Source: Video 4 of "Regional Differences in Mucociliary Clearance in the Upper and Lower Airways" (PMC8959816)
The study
The authors track fluorescent beads on the airway surfaces of just-euthanised mice, in the nasal cavity (posterior nasopharynx) and the trachea, to measure how cilia and mucus carry particles. In the trachea they distinguish the ventral and lateral walls, supported by cartilage, from the posterior (dorsal) membrane, which lies over the trachealis muscle.

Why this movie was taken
The posterior membrane cannot be viewed in the closed trachea, so the trachea was opened and much of the ventral and lateral walls removed. Fluorescent beads (200 nm) were aerosolized directly onto the open trachea just before filming. Single beads are too small to see; the bright spots are clumps. Greyscale, single panel; the on-screen label reads "MCC of beads aerosolized on posterior membrane and walls of open trachea" (MCC = mucociliary clearance). The posterior membrane lies in the middle of the image. Genotype is not stated for this movie (probably normal C57BL/6N). Scale bar 500 µm. No clock; frame interval and head-tail orientation are not stated. About half the frames are duplicates.

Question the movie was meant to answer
How, if at all, do beads move on the posterior membrane and on the remaining walls of the opened trachea?

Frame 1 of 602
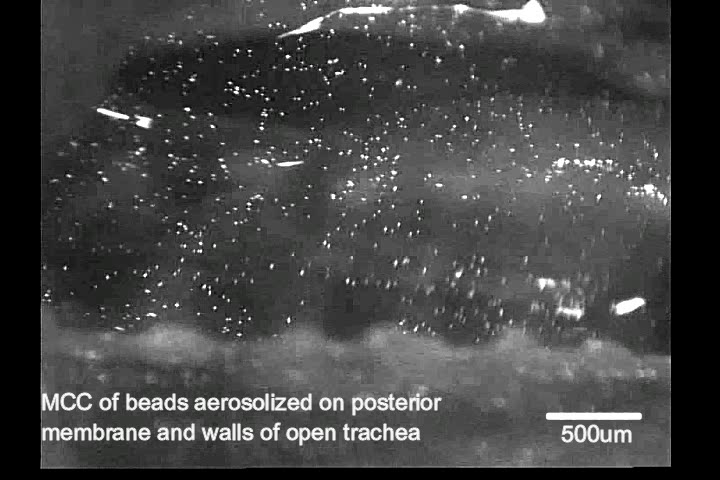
This is the inner lining of a just-euthanised mouse's trachea, opened so that the posterior membrane lies between the remaining strips of wall. Ciliated cells, interspersed with secretory cells, normally beat in a thin periciliary liquid and push the overlying fluid and mucus toward the larynx. Circulation has stopped, but work on excised airways shows that cilia keep beating after death while their ATP and surface liquid last, so transport can still be tested. The walls are stiffened by cartilage, whereas the membrane lies over the trachealis muscle; the experiment asks whether both carry particles, and in which direction.

The lining has just received its aerosol. Bead clumps lie scattered across almost the whole surface, mostly as separate spots, so both regions start with tracers; no mark shows where the membrane ends and the walls begin. A loose line of clumps runs along the middle and slants toward one cut edge, perhaps already collected by flow. At the same end, but off this line, clumps form short rows along the airway, which mucus or uneven deposition could explain. Spots near the cut edge are stretched across the airway; this could be movement during exposure or defocus on sloping tissue. Neither the cilia nor unlabelled mucus is resolved, and one frame cannot show transport, so bead movement must now report ciliary function.

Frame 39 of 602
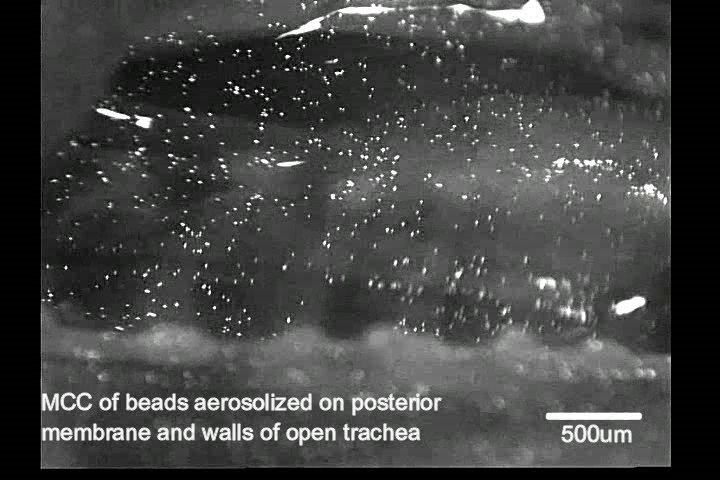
The posterior membrane is carrying beads. Cilia are probably driving a narrow stream that runs along almost the whole length in view, from the middle of the opened airway obliquely toward one cut edge, so the membrane probably lies at a slant here. A few separate lanes at the upstream end feed into a single line some 50–100 µm wide. Along its middle stretch, a file of clumps advances steadily by about 80–160 µm; upstream and at the edges, most go only 10–40 µm. All go one way, toward the end where the stationary rows lie. Farther down the stream an elongated aggregate loosens, and its leading part starts to extend in the same direction.

Outside the stream, more than 400 clumps on either side stay within about 5 µm, including the rows and a bright fibre beside the path. This rules out a shift of the tissue and confines transport to a strip. The walls' cilia may be sparse or poorly coupled to the beads, or their mucus may hold them; stillness alone does not show that cilia have stopped. Drainage of liquid along a groove could add to the stream but is not seen. The stretched spots near the cut edge keep their shape and place, favouring defocus on a slope.

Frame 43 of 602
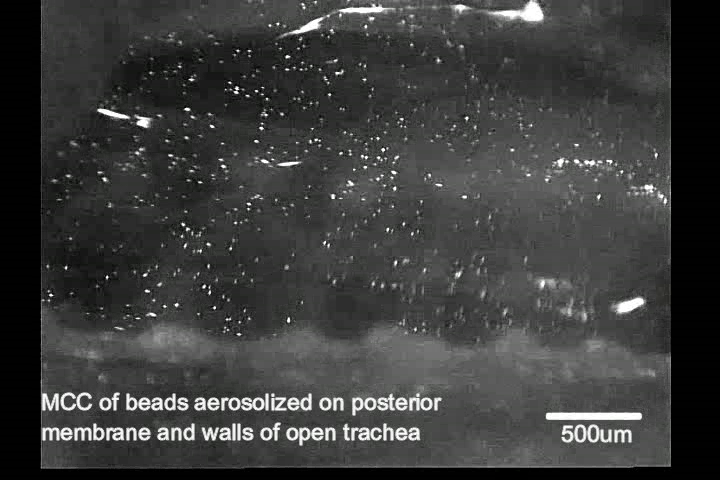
The posterior membrane's stream moves on only slightly, as expected for so few frames. Its fastest clumps gain about 10–20 µm in the same direction, in keeping with the pace just seen, while most shift too little to measure and the clumps on the walls stay in place. Nothing here suggests that the cilia have paused.

Many faint clumps become hard to see, but cilia have probably not cleared them: they fade almost together and in place, on the moving strip and the still walls alike, while the tissue's background glow also drops, which points to a change in illumination or video encoding. Clearance should instead shift clumps progressively along the airway.

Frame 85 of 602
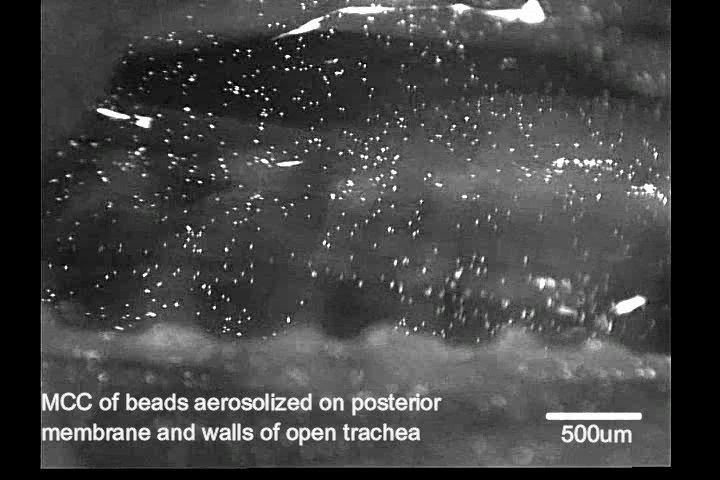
The posterior membrane keeps its stream running, and the flow is uneven along its course. In the middle stretch several clumps travel about 190–215 µm in file, some 5 µm per frame, whereas many on the flanks and upstream cover less than 70 µm. Cilia probably propel the surface layer fastest where their fields are dense and aligned, or where beads ride on mucus rather than on the epithelium.

Downstream, the leading part of the loosened aggregate breaks away and advances about 150 µm, becoming more diffuse. Its trailing part stays behind as a short bar while other clumps pass beside it, so this piece is probably held by mucus or a contact with the epithelium within a flowing strip.

The clumps on the walls, the rows and the bright fibre stay within about 5 µm. Wall cilia therefore give no comparable transport, through trapping, weak coupling or absence of beat. Many faint clumps are visible again where they were before, which supports the earlier reading that cilia had not cleared them.

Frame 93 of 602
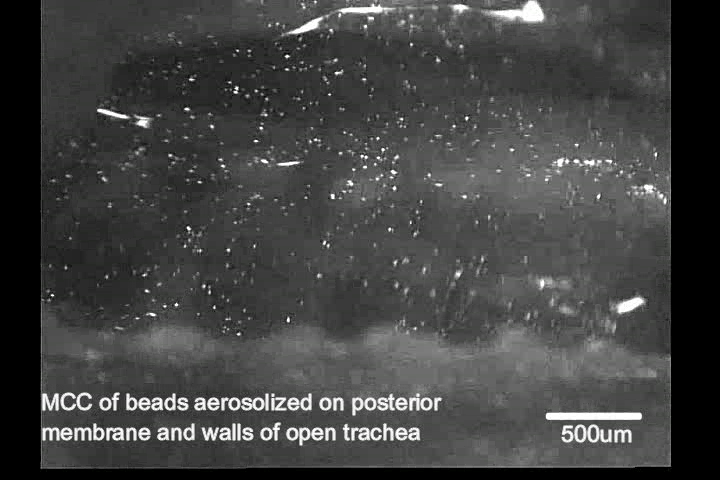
The posterior membrane continues to carry its file of clumps: over these eight frames the stream's clumps advance some 10–35 µm in the usual direction, well above the 1–2 µm scatter of the clumps on the walls. Transport is therefore continuous rather than a series of separate pushes. The broken-off piece of aggregate and the bar left behind it change little over so short a time.

Many faint clumps dim again, together with the tissue glow. Because they reappeared in place after the earlier dimming, this is more likely illumination or encoding than clearance. Faint slanted streaks replace some clumps near the cut edge, but in such a degraded patch they cannot be read as flow across the airway.

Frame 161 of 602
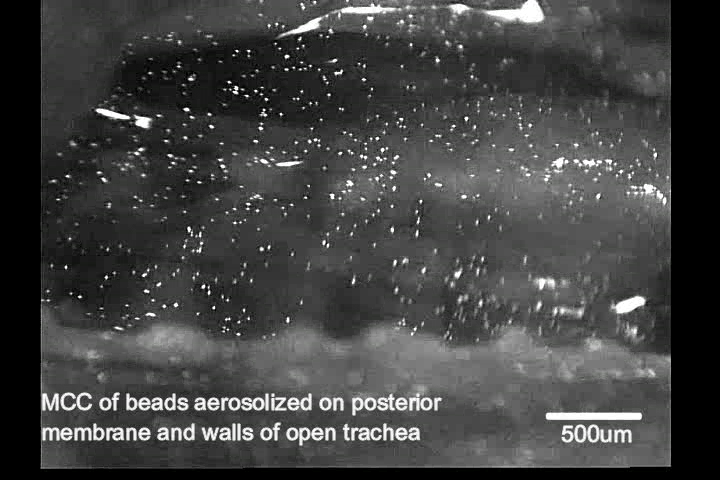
The posterior membrane carries beads along its whole visible length, with clumps typically gaining about 115 µm while those on the walls stay within about 5 µm. The piece freed from the aggregate goes on about 100 µm, gradually and without a halt, and passes the bright fibre; it keeps to the line that the rest of the stream follows toward the cut edge. Coordinated ciliary beat is the likeliest drive. Drainage in a groove is not excluded, but would have to act on this strip alone.

One clump in the middle stretch speeds up and overtakes its neighbours, covering about 450 µm. Nearby, beside the main file, fainter clumps follow crossing paths and at least one moves briefly backward by about 80 µm. The flow there is locally disturbed; an uneven field of cilia or the uneven surface over the cut cartilage could set up a small eddy.

The bar left from the aggregate turns from a hook to a strand lying along the stream, as expected if it is tethered. Mucus could hold it, although mucus is unlabelled. Dimmed clumps reappear in place, so they had not been cleared.

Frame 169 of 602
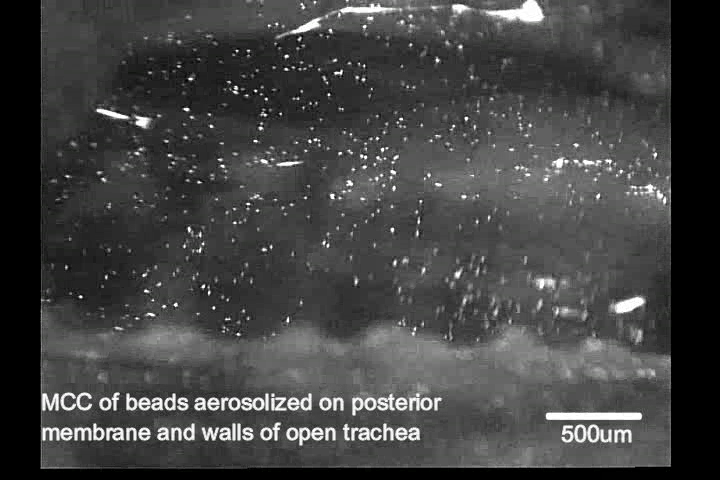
The posterior membrane is still transporting. In eight frames its clumps advance about 10 µm on average and up to 25–30 µm at the fastest, in the same direction as before, while the clumps on the walls stay within a few micrometres. The piece freed from the aggregate takes part in this, moving a little farther past the bright fibre. Its small step therefore belongs to a general flow and is not just an error of measuring a blurred spot.

The strand behind it holds its place in the current, as expected of material tethered to mucus or to the epithelium. Clumps that dimmed midway return at the same positions or farther along the stream, so this was not clearance. The stationary rows and scattered wall clumps give no hint of slow transport in so few frames.

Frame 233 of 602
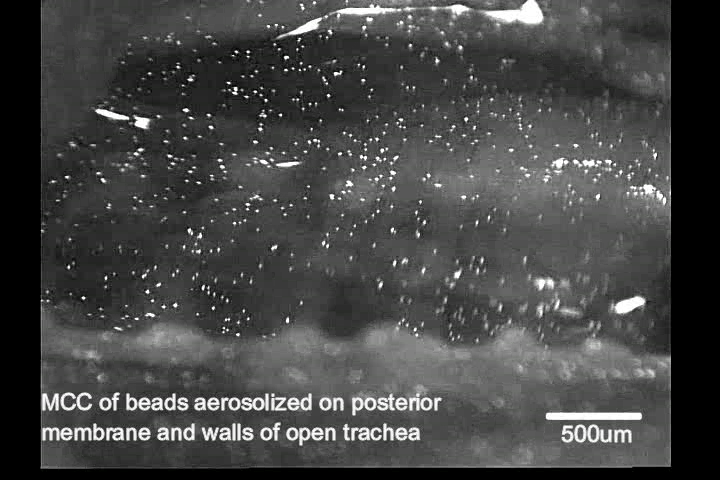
The posterior membrane is clearing beads past the end of the view. The freed piece of aggregate moves on past the bright fibre, spreads out and leaves about mid-interval. Other clumps follow it: near the strand, several cover about 150–195 µm, and farther upstream one covers about 245 µm. Upstream, clumps arrive more slowly and more widely spaced, so the file in the middle stretch is thinning as it drains. With the walls' clumps still fixed, this remains ciliary transport confined to one strip, or less probably a drainage groove.

The strand stays where it is while small clumps reach it, slide along its side and leave from its far end. Its apparent bending and lengthening come largely from these passing clumps. The small spots just beyond it are therefore mostly beads carried past, not necessarily pieces shed from it. A fixed, sticky body such as a mucus tether lying in the flow would behave this way.

Clumps on the walls, including the rows, hold their positions.

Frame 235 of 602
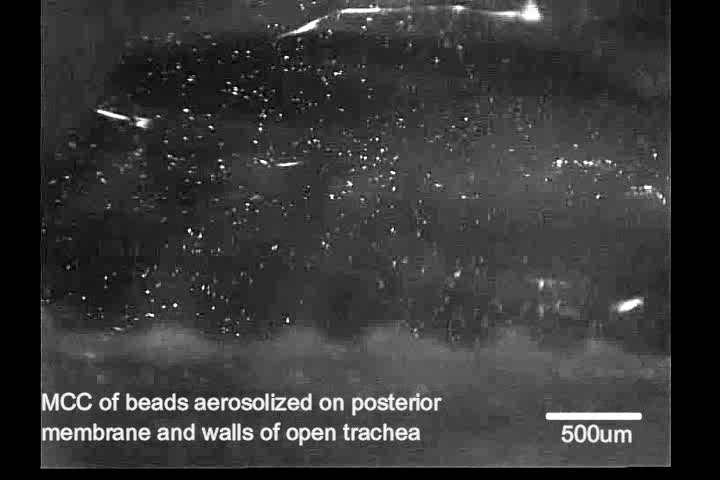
The stream on the posterior membrane cannot be judged over these two frames. At its recent pace most clumps should gain only a few micrometres, about the error of placing them, so the apparent stillness says nothing about the cilia. The clumps on the walls, the bright fibre and the strand also hold their places.

Many faint clumps vanish together. Cilia are very unlikely to have swept them away: the loss spans moving and still regions, leaves no displaced beads, and comes with a drop in tissue glow, as in the earlier dimmings that reversed in place.

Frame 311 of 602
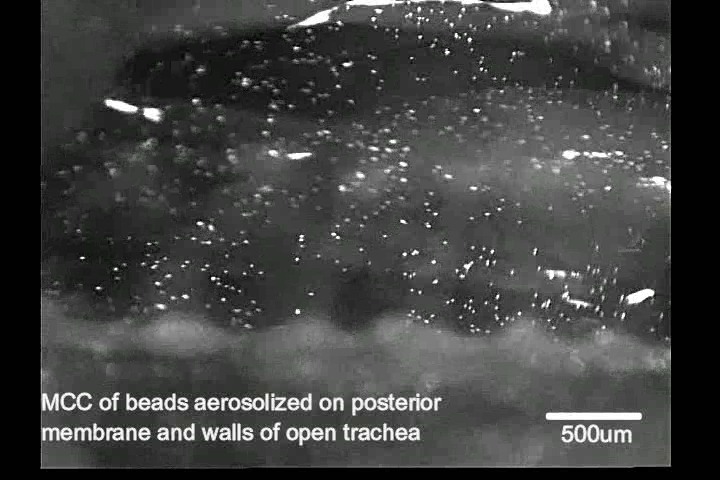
The posterior membrane goes on carrying beads through a disturbance of the preparation. The view or tissue shifts by up to about 100 µm and ends some 70 µm away, but measured against the fixed wall clumps, the stream's clumps still advance by about 90 µm, and by 200 µm or more at the fastest, in the same direction. Flow that ignores such a jolt is not produced by the jolt. A small group passes the bright fibre and leaves the view, as the freed piece did before it.

Beside the main file in the middle stretch, one clump runs backward by about 150–180 µm while neighbours a few tens of micrometres away move forward or stay fixed. This is probably a small eddy where ciliary fields meet or the surface is uneven; a return current in a deeper liquid layer is also possible.

The strand stays at its site with clumps collecting on and passing it. After refocusing, stretched spots near the cut edge become compact, confirming that their shape came from defocus. The wall clumps and rows keep their spacing throughout.

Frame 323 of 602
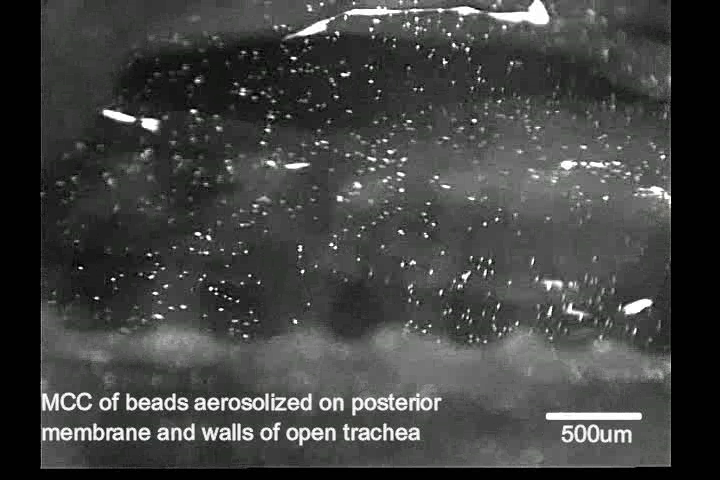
The posterior membrane carries beads on through these few frames: relative to the fixed wall clumps, the stream advances about 15 µm on average and 60–70 µm at the fastest. The largest movement in the view is something else. At the very end, tissue and all clumps jump together by roughly 50–60 µm, mostly across the airway. Cilia would carry surface beads past fixed landmarks, so the preparation or the view shifted. A muscle contraction is unlikely, since it should change spacing across the membrane more than on the stiffer walls, and none is evident.

The strand survives the jump, which fits its anchorage to mucus or epithelium, and clumps remain beside it on their way downstream. Clumps near it again look stretched across the airway, while many others stay compact; renewed defocus on a slope is more likely than flow. The rows and scattered clumps on the walls keep their spacing.

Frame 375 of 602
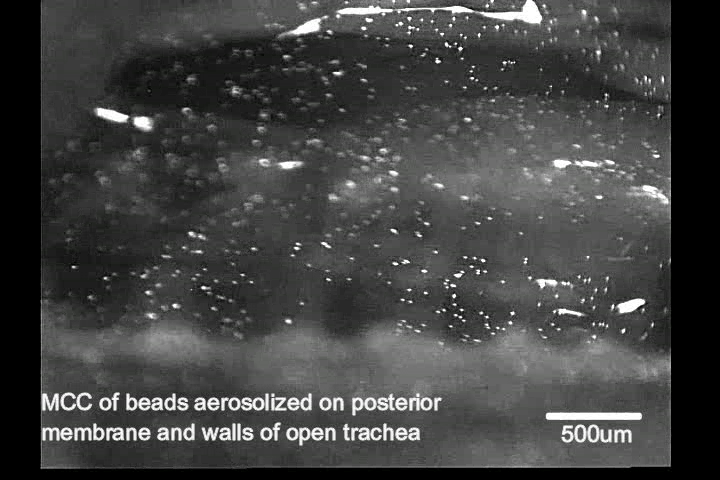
The posterior membrane is clearing beads briskly at its downstream end. Past the strand and the bright fibre, clumps stream out of view at about 5–8 µm per frame, several covering 230–340 µm, whereas in much of the upstream stretch they make 1–2 µm per frame. Denser or better aligned cilia downstream, or beads lifted onto a freer mucus layer after passing the strand, could explain the gain in speed; a steeper slope helping drainage could too. Upstream, one clump also covers nearly 300 µm, so fast transport is not limited to the exit.

Beads reach the strand, collect along it and leave from its far end as a small row. The strand itself looks straighter but keeps its position.

After an early repositioning of about 40 µm, the wall clumps and rows keep their spacing. Many have turned into soft rings, an effect of focus; each stays in place, so this reflects neither dispersal nor flow. Trapping in sticky or drying mucus, or weak coupling to cilia, could hold them.

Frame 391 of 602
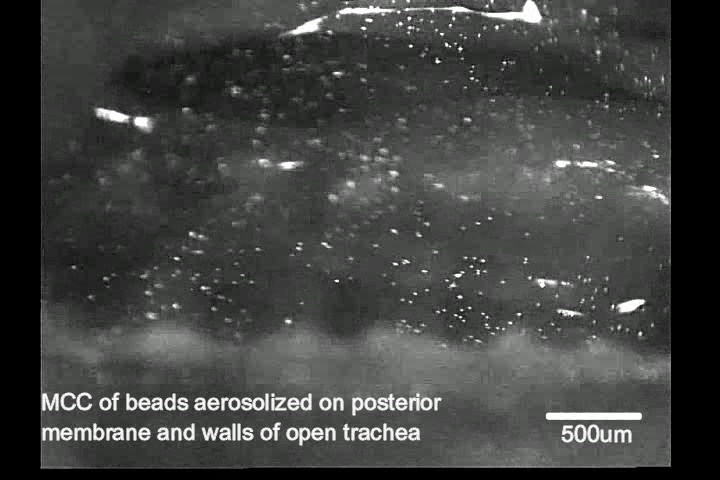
The posterior membrane is still transporting: its clumps gain about 30 µm over this short interval and up to about 100 µm at the fastest, while wall clumps stay within a few micrometres. Near the downstream end, clumps that had left the strand continue past the bright fibre toward the exit, and others take their place along the strand's side. The strand keeps its position, so its shape is held by attachment while beads slide by.

Clumps fade across both regions. Many return in the same places on the walls, and in the stream they return farther along, so, as in the earlier dimmings, the fading is not clearance. A faint streak on the wall does not return fully, but no moving piece can be followed from it.

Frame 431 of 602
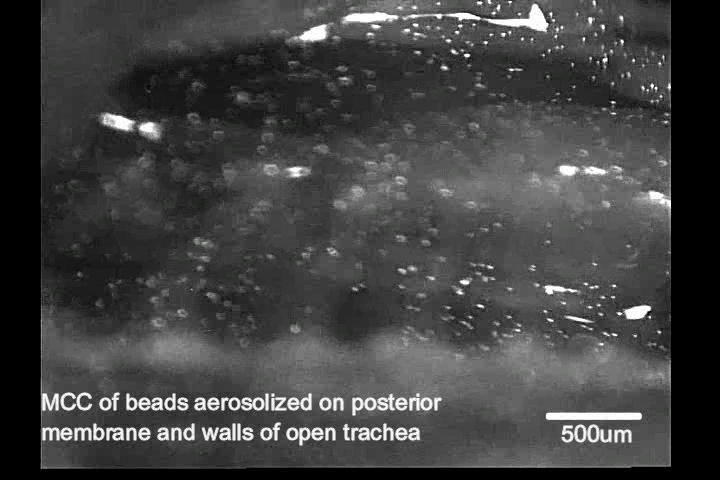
The posterior membrane carries beads at an undiminished pace: clumps in the stream typically gain about 65 µm, and those near the exit and in the middle stretch 170–210 µm. This is as fast as in the early intervals, so neither drying nor loss of ciliary beat has stopped it. Beside the strand, a short row of four or five clumps slides along its edge one behind another, and the leading ones then leave it downstream. The strand itself stays put. Beads thus pass a fixed object in a steady current, which fits cilia moving a thin surface layer around mucus stuck to the epithelium.

The rows and scattered clumps on the walls hold their positions, so the contrast between a moving strip and still walls persists. At the very end, clumps and tissue shift together by roughly 50 µm, and many wall clumps turn to rings: repositioning and refocusing, not clearance. A faint wall streak is visible again and stays put, so its apparent loss in the last note was probably dimming.

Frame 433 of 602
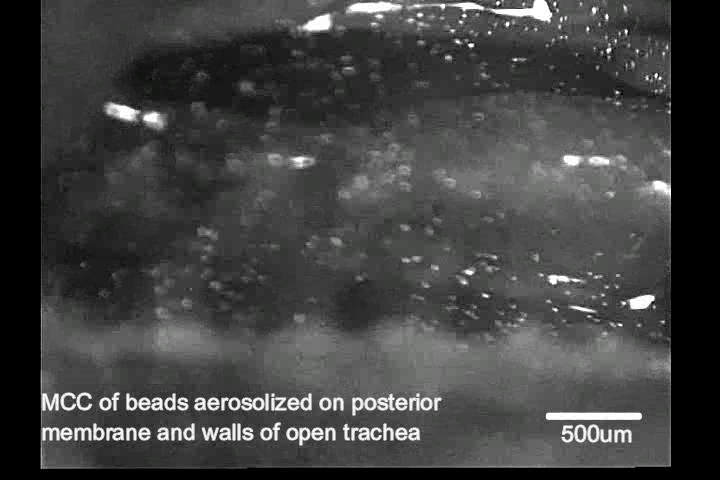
The posterior membrane's stream cannot be separated from a jolt of the whole preparation over this two-frame step. All clumps, moving and fixed, shift by nearly the same distance, about 60 µm and mostly across the airway, and the tissue's dark folds and edges go with them. Ciliary transport would carry the stream's clumps past the fixed ones along the airway, but in two frames only by a few micrometres. Trachealis contraction should change the spacing across the membrane more than along the stiffer walls, and that is not seen, so the repositioning that began at the end of the last interval probably continues.

Beads and tissue travel together, so the clumps rest on the lining and are not floating free above it; this doesn't reveal how cilia beat beneath them. Many faint clumps soften or drop out in place, probably from blur and encoding rather than clearance.

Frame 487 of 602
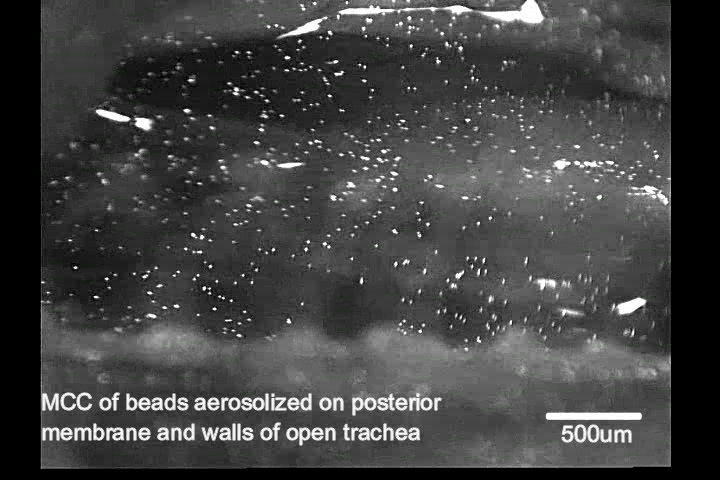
The posterior membrane still conveys beads after the jolt. Measured against fixed clumps, those in the stream gain about 60 µm, and 130–210 µm at the fastest, along the same oblique path past the strand and bright fibre. Fewer clumps now occupy its downstream part, probably because much of the early load has already been carried out while the supply from upstream is sparse.

As focus changes, soft rings on the walls resolve into hundreds of sharp single clumps. These were present all along and have not been newly delivered. They keep their spacing and show no depleted zone, so the walls retain their load while the strip beside them empties. Mucus may hold these beads, or the wall's cilia may couple to them poorly; the fall in moving clumps need not mean that the membrane's cilia are failing.

The tissue and all fixed clumps shift by roughly 50–60 µm, mainly along the airway, so the preparation or view moved. Spots near the cut edge that soften or stretch across the airway reflect the new focus.

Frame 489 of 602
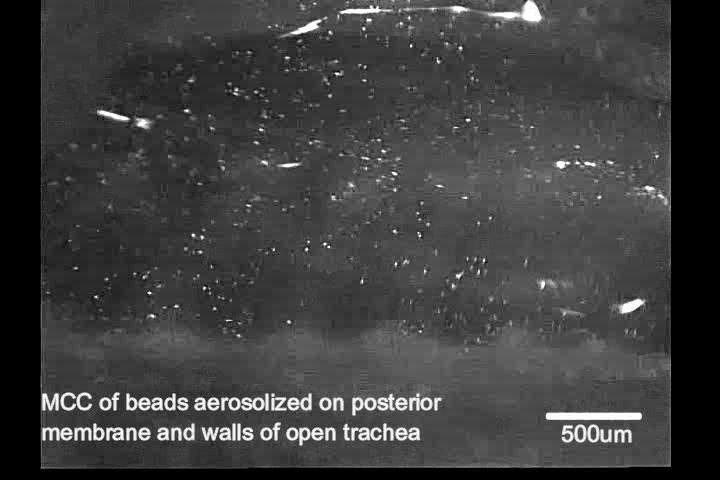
The stream on the posterior membrane is not measurable over these two frames. At its recent pace most clumps should gain only a few micrometres, about the error of placing them, so the step cannot test whether cilia still beat. Clumps on the walls, the rows, the strand and the bright fibre keep their places too.

Many clumps fade at once and in place, while the tissue's own texture flattens. Cilia could not plausibly clear the moving strip and the still walls simultaneously without displacing a bead, so this is probably another encoding or illumination loss. The contrast between the transporting membrane and retaining walls therefore stands.

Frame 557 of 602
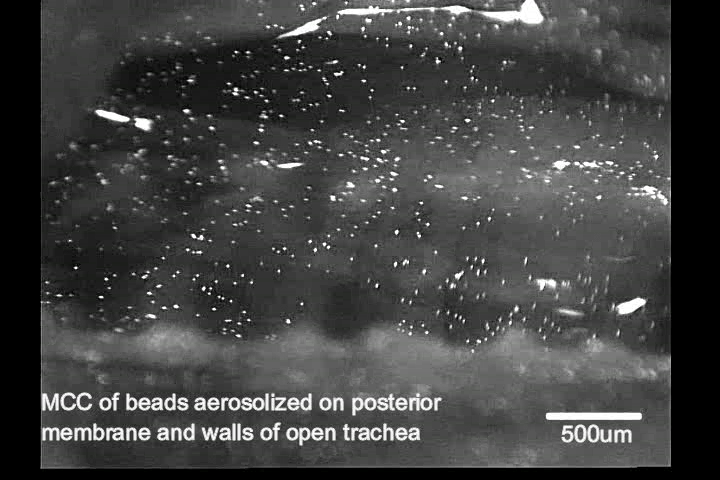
The posterior membrane is still carrying beads this late in the recording. With a steady view, clumps in the stream gain about 60 µm on average. One slides past the strand and covers nearly 300 µm toward the exit; others in the middle stretch cover 100–160 µm, and upstream clumps still arrive in their separate lanes. The typical pace is near the low end of earlier intervals, so some slowing is possible, but the cilia have clearly not stopped. Few clumps now reach the downstream end, mainly because the stream carries fewer of them.

Beside the main file, one clump drifts backward by about 60 µm while neighbours move forward. This again suggests a small eddy at the stream's edge in the same middle stretch.

On the walls, more than 400 clumps stay within about 6 µm, and those that faded regain their signal at the same sites. Wall retention, through mucus trapping or weak ciliary coupling, therefore does not come from a general loss of beat. The strand and a faint wall streak stay put.

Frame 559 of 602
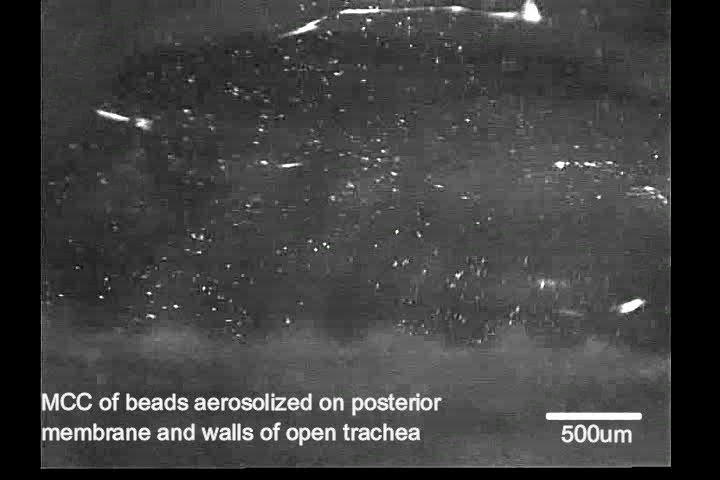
The posterior membrane's stream moves too little to measure over these two frames, as expected at its recent pace of roughly 1–4 µm per frame. The walls' clumps, the rows, the strand and the bright fibre also stay in place. The step adds nothing on whether the cilia have slowed.

Many fainter clumps on both the stream and the walls weaken or disappear together, and the tissue's own texture flattens into blocks, which points to encoding loss rather than clearance. No clump is displaced as it fades, and after earlier dimmings of this kind the wall clumps came back at the same sites.

